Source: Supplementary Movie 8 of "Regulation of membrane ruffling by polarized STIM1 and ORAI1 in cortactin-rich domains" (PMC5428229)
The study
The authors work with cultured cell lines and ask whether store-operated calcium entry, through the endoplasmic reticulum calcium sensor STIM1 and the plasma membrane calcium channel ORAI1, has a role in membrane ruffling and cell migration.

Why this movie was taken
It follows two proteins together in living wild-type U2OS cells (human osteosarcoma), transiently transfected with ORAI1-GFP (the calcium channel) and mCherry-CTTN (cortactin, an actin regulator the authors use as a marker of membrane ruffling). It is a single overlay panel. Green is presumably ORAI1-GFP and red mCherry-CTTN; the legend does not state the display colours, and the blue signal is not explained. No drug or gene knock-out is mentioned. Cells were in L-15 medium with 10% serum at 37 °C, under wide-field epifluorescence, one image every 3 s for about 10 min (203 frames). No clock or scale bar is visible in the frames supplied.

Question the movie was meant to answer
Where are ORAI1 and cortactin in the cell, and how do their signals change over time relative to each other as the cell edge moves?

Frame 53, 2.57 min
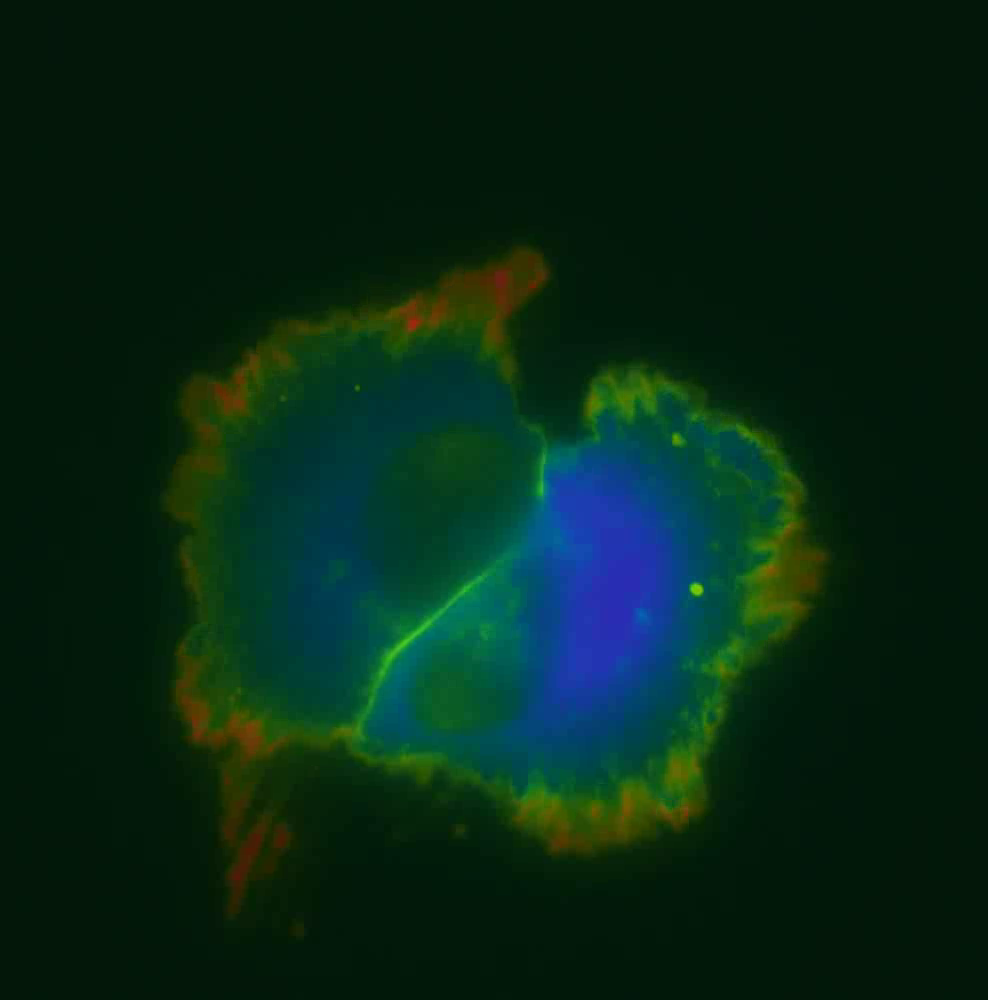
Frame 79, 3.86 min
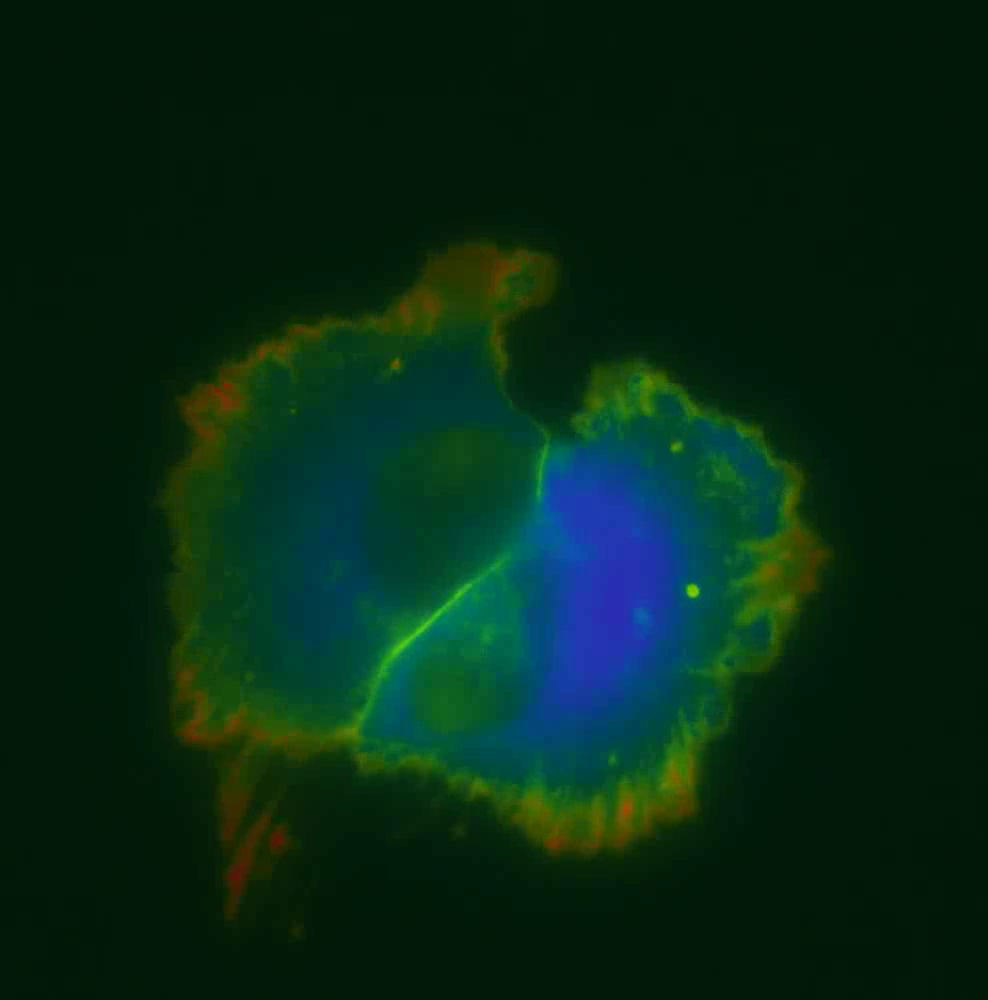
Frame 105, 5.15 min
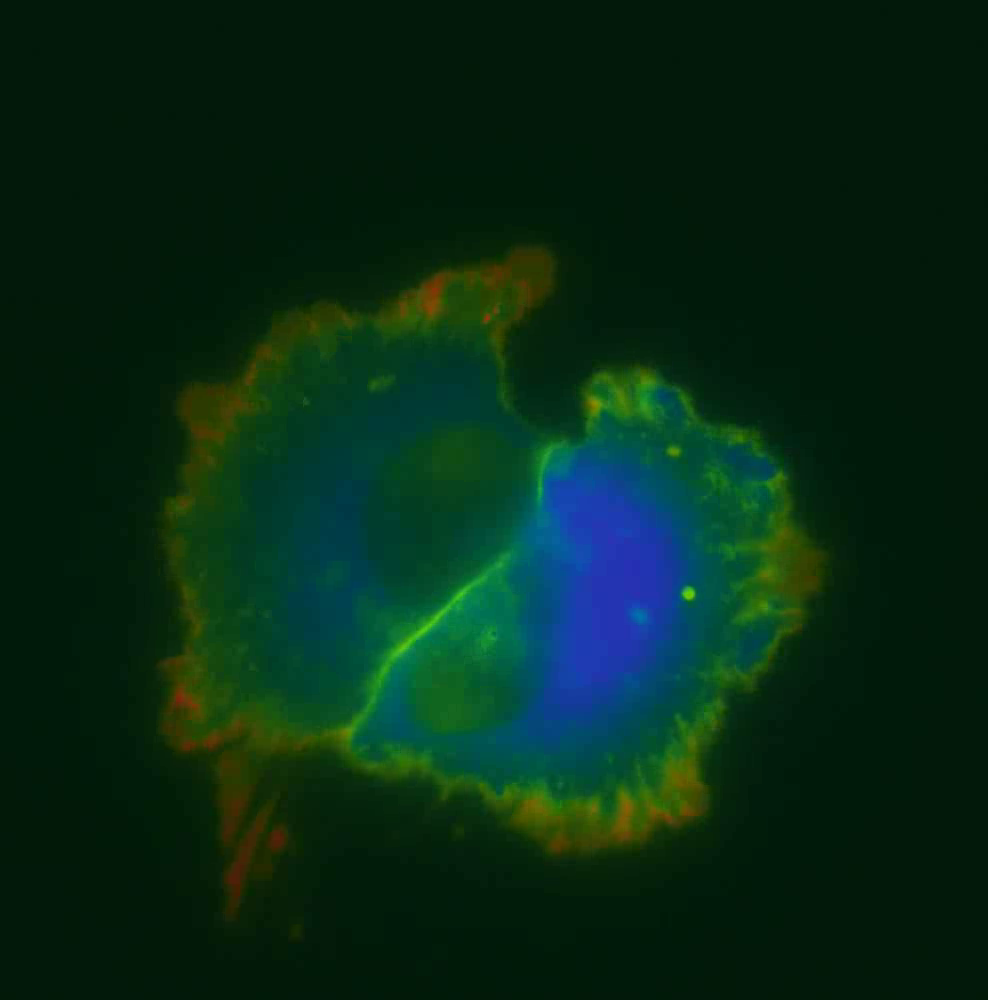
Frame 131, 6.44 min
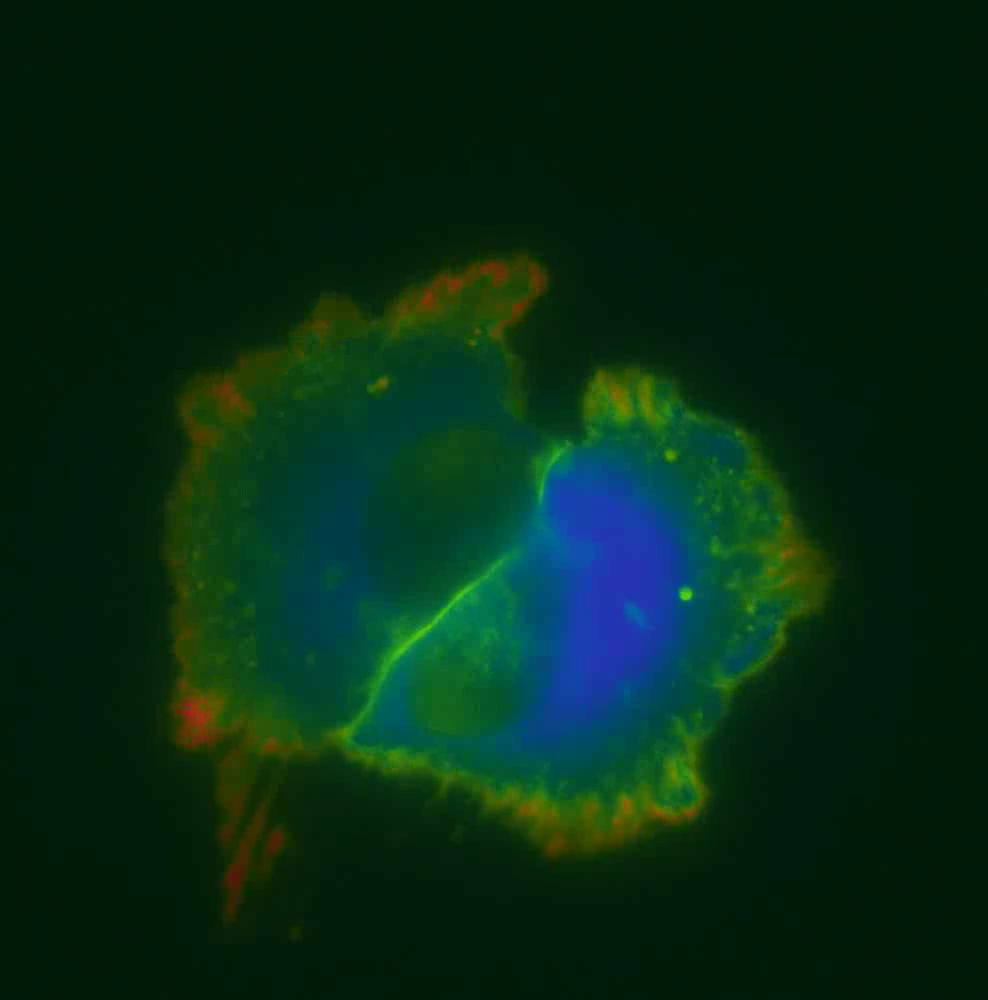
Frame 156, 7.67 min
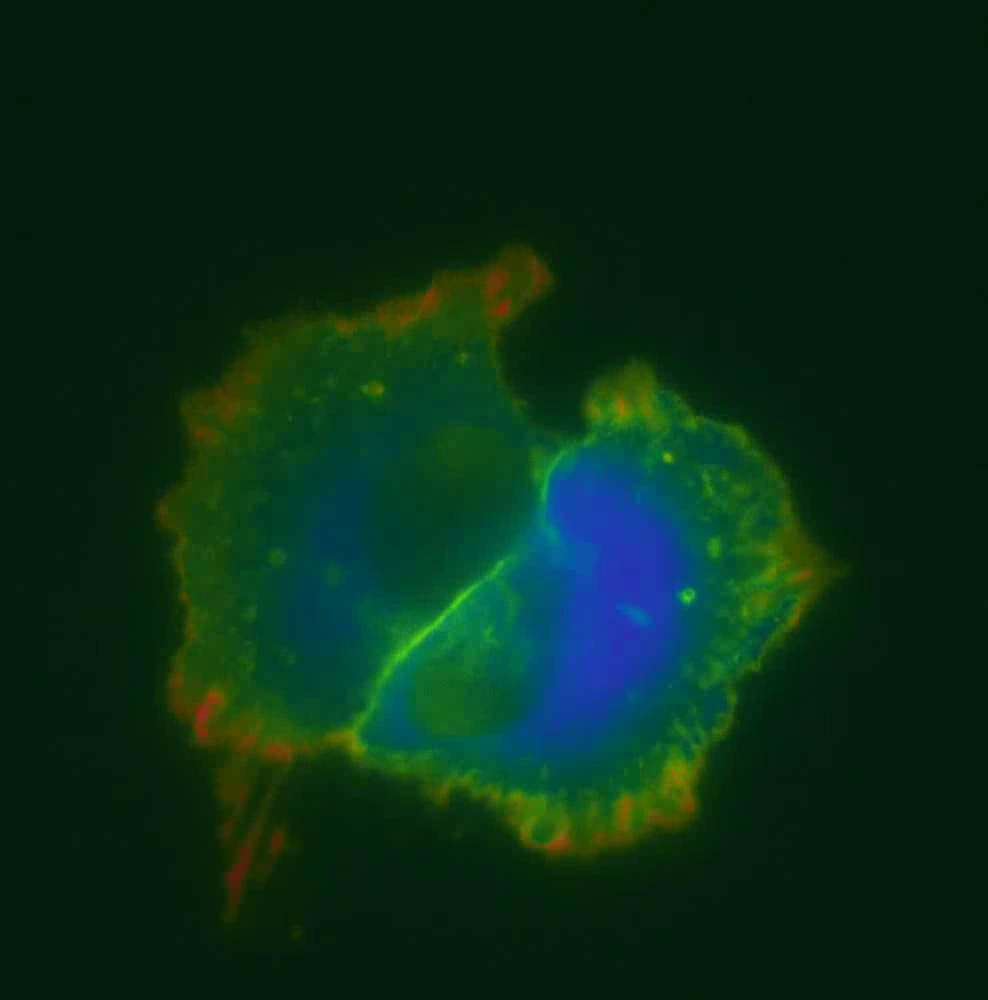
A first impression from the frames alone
ORAI1 changes from a nearly smooth sheet to many discrete puncta in both cells, without matching cortactin. Frames: the lamellae look mostly smooth in the first two minutes. Fine ORAI1-bright dots then appear in the larger cell, and a mesh in the smaller cell breaks into puncta, until by 8-10 min both lamellae are speckled. Most dots show no local cortactin excess. The notes read them as internalised vesicles or collapsed folds. Established knowledge: ORAI1 also gathers into puncta when store depletion brings STIM1 to ER-plasma membrane junctions. Inference: the cells may be gradually entering a store-depleted, SOCE-engaged state, perhaps driven by ruffle signalling or by repeated illumination. That would matter more to the study than uptake. Focus, flattening or a rising display level could also reveal puncta that were already there.

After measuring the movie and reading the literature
Some ORAI1-rich spots come from collapsing ruffles
In one ten-minute movie of two cells, spots rich in the calcium channel ORAI1 become more numerous behind the edge, clearly in one cell and weakly in the other, and the two clearest examples start in ruffles and move inward, while the movie's colours are a ratio map rather than a two-protein overlay.

The decisive tests cannot be run on this movie: there is no STIM1, calcium or uptake reporter, no neutral membrane marker and no separate channels. What follows concerns two cells in one movie; the other two movies opened show cortactin only.

The colours need correcting first. Blue falls where red rises, and Fig. 7a shows this field as a GFP/mCherry ratio in pseudocolour. Red margins mean much ORAI1 relative to cortactin; the blue body means much cytosolic cortactin. The supplementary legend does not say so.

Do dots increase? In fixed regions, spots above 12% relative contrast in the larger cell's mid-lamella rise from 2 to 17-23, while dark control spots stay between 0 and 4. At a lower threshold bright and dark spots both rise, so the faint speckle cannot be separated from display and compression effects. The smaller cell changes weakly, 21 to 30, and its outer ring falls, 43 to 33. The change is therefore shown for one cell and is only suggestive in the other. Background and hue drift through the movie; dimming one late frame does not lose its dots, and the junction does not sharpen.

Where do they come from? Of three features followed by hand, two begin in ruffles of the larger cell and travel inward some 75 and 85 pixels while slowing; one is a fold that condenses into a compact body. The third runs about 34 pixels back toward the margin. The smaller cell's mesh shows several inward streaks, which I did not count. Against a single origin, one lower-left spot appears in place and stays for about seven minutes, and another body appears and vanishes without approaching from the edge. Only 11 of 21 back-tracked dots moved inward, and automatic tracks ran both ways, though both trackers are unreliable.

All 21 late spots measured in the larger cell have a higher ORAI1/cortactin ratio than their surroundings. That fits membrane that has lost its actin coat, as described for new macropinosomes, and known vesicular ORAI1 traffic, but does not prove uptake.

So ruffle-derived membrane is the best reading of the conspicuous moving features, about 0.65. Store-depletion puncta are not needed for those, but remain possible for the stationary minority and are untested. The source passages read discuss only the ruffle itself; Fig. 5 shows static puncta. Raw channels, a neutral membrane marker, dextran and tagged STIM1 would settle it.

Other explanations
1. ORAI1 gathering at ER-plasma membrane junctions after store depletion. For: ORAI1-rich dots increase; a lower-left spot appears in place and stays about 7 min. Against: A and C come from ruffles and move; B runs outward; no depleting agent in the passages read. No STIM1 or calcium data, so it is neither supported nor excluded for stationary dots. ~0.12 for the larger share; higher for the fixed minority.
2. Display or codec effect. For: background and hue drift; block compression; at low threshold bright and dark counts both rise in places; the core count rises too. Against: at higher contrast in the larger cell bright rises and dark does not; dimming neutral (one frame). ~0.13 as main cause, likely a contributor, particularly in the smaller cell.
3. Focus change or thinning that unmasks existing dots. For: lamella ratio rises. Against: junction sharpness steady, fibre sharpness falls; moving features are followed from ruffles. ~0.10 as main cause.
4. Light-driven stress or endocytosis as upstream trigger: not testable here.

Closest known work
Nearest opened: PMC8590015 (passages): a membrane marker (MyrPalm) labels ruffles that form macropinosome cups; new macropinosomes lose their actin coat and some collapse back. Same: ruffle origin, loss of actin. Differs: no ORAI1, RPE1 cells, and internalisation tested there.
PMC7372555 (passages): Orai1 endocytosed by a dynamin- and flotillin-dependent route to Rab7 endosomes. Same: ORAI1 in vesicles. Differs: antibody uptake assays, no link to ruffles in passages read.
PMC4689489 (passages): ruffles that seal give macropinosomes moving centripetally; no ORAI1.
Not opened, abstract or opening only: PMC7840751 (Orai1 internalisation in meiosis); PMC5316956, PMC7958290 (STIM1-Orai1 puncta after depletion); PMC6658532 (ER-PM junctions).
Left as new: only ORAI1-rich features seen live leaving ruffles (2 hand-followed in one cell). No such paper was found, but searches matched titles and abstracts only.

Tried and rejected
Green = ORAI1, red = cortactin. Counts in a mask that follows the cell. Label-restricted counts whose dark control was faulty, constant at ~430 (redone). Automatic linking (mixes ruffles and junction, both directions common) and back-tracking (jumps), reported but not relied on. Movies 3 and 7 as controls (different label, unmatched detector). Absolute GFP and mCherry reconstruction (brightness law unknown).

